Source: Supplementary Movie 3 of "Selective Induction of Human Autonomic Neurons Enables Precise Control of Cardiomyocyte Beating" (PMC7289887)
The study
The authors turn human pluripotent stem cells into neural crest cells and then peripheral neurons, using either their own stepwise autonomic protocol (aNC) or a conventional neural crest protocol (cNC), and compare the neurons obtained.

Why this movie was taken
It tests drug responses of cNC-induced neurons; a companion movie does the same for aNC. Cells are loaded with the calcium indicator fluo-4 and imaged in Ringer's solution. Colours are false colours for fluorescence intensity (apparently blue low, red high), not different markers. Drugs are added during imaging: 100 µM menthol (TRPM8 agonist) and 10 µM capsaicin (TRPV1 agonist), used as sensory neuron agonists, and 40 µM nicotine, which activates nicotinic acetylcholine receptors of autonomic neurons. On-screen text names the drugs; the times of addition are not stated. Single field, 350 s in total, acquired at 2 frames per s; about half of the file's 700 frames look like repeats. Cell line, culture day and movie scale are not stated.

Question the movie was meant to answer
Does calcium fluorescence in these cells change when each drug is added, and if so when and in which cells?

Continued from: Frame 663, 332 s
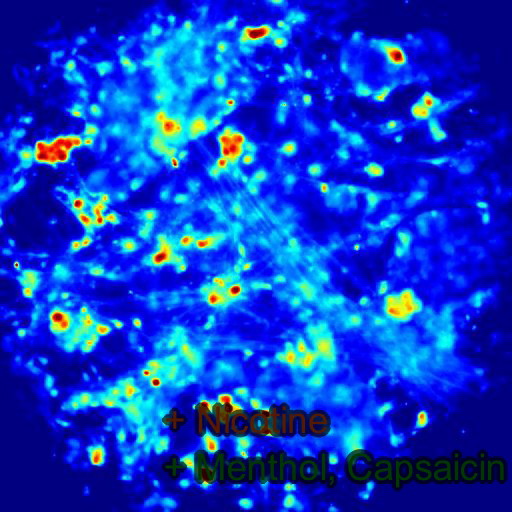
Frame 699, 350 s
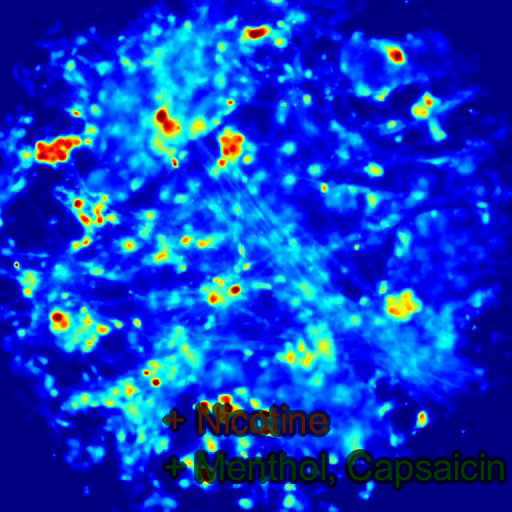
Individual cells are still loading and clearing calcium independently as the recording ends, about 150 s after the nicotine label. The lower-left soma that rose in the last note fades through 335 and 338 s and is dim again by 341 to 344 s, so its rise was reversible rather than fatal overload. The central-left soma that peaked at 324 s falls to moderate over the same period, and the elongated lower-margin cell also declines. Each is probably pumping out its own load.

A soma at the lower edge of the upper sheet does the opposite: after creeping up slowly for more than two minutes, it climbs steeply from around 340 s and saturates by the end, while most neighbours hold steady. It is not the upper-sheet soma that rose after menthol and capsaicin, which lies higher in the sheet and stays low now. This late rise therefore shows that cells can fire without a new addition, but takes nothing away from the earlier responder.

Overall, the clustered loading of somata, clumps and neurites soon after menthol and capsaicin stands out from the background. Nicotine produces no comparable response, and ongoing asynchronous activity limits what can be said about any one cell.

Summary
Neurons keep resting calcium low by pumping it out or into the ER. It rises when receptor channels open, when firing opens voltage-gated channels, or when the ER releases its store; fluo-4 reports the rise but not the route. In this mixed culture of ganglion-like clumps, neurite bundles and broad sheets, most cells held steady before drugs, but a few crept upward and one process-bearing cell flared at 20–24 s and was recovering by 47 s. The menthol and capsaicin label appeared at about 48 s. Large shared changes at 49–54 s affected cells and empty gaps alike and were probably optical, with flow nudging loose cells. From about 58 to 76 s, a cluster of somata, the far-left, central and right-hand clumps and a network of neurites loaded calcium; some later recovered, while other cells took up calcium singly. The nicotine label appeared at about 199 s with a smaller shared disturbance, and no synchronized response followed. Single cells kept loading and clearing calcium until 350 s, so intrinsic or synaptic activity probably continued throughout.

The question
The movie answers this largely for menthol and capsaicin. About 17 local rises began between 50 and 70 s, against about five in the preceding 50 s and usually one to three per 10 s afterwards, and neurites brightened with them. A minority of somata and several clumps therefore probably responded, directly or through synapses, within 8–25 s of the label. TRPM8 and TRPV1 cannot be separated because the drugs share one label. Nicotine produced no clear collective response: rises began about as often in the 50 s after its label as in the 50 s before, and neurites did not brighten. Three neighbouring somata on the left that saturated at 212–218 s are the best candidate responders, but they crept upward before any drug. In the companion movie of autonomic-protocol neurons the pattern is the reverse: no collective response to menthol and capsaicin, then clumps and neurites brighten within about 20 s of nicotine, although the same agonists were already present. Prior menthol and capsaicin therefore need not abolish a nicotine response, but menthol can inhibit α7 receptors (PMC3720735), so absent receptors cannot be inferred. Spontaneous activity, saturation, a single field without a vehicle control and unstated addition times limit both tests.

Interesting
First, the lower-margin cell's processes brightened before its soma (18–24 s). Calcium entry in thin neurites, or a signal starting there, could explain this. I am fairly sure of the order, less of the cause. Faster imaging with tetrodotoxin, calcium-channel blockers or ER depletion, followed by neuronal and glial staining, would test it.

Second, the far-left, central and right-hand clumps are brighter at 199 and 350 s than at 54 s, although some individual somata recover; the lower-left clump, in the same field, is not. That contrast makes a focus change or a shared optical offset an unlikely full explanation and points to lasting calcium entry, excitability or slow clearance in particular clumps; confidence is moderate. Ratiometric imaging, vehicle controls and separate agonists with TRPM8 or TRPV1 antagonists would help.

Third, three neighbouring somata beside the dark gap on the left saturated almost together at 212–218 s, whereas somata in the nearby central-left area rose repeatedly but out of step. The left trio may share synapses, gap junctions, a common input or nicotinic receptors; confidence is low because it is one event. Longer drug-free recordings with synaptic, gap-junction or nicotinic blockers, plus paired electrophysiology, could distinguish these.

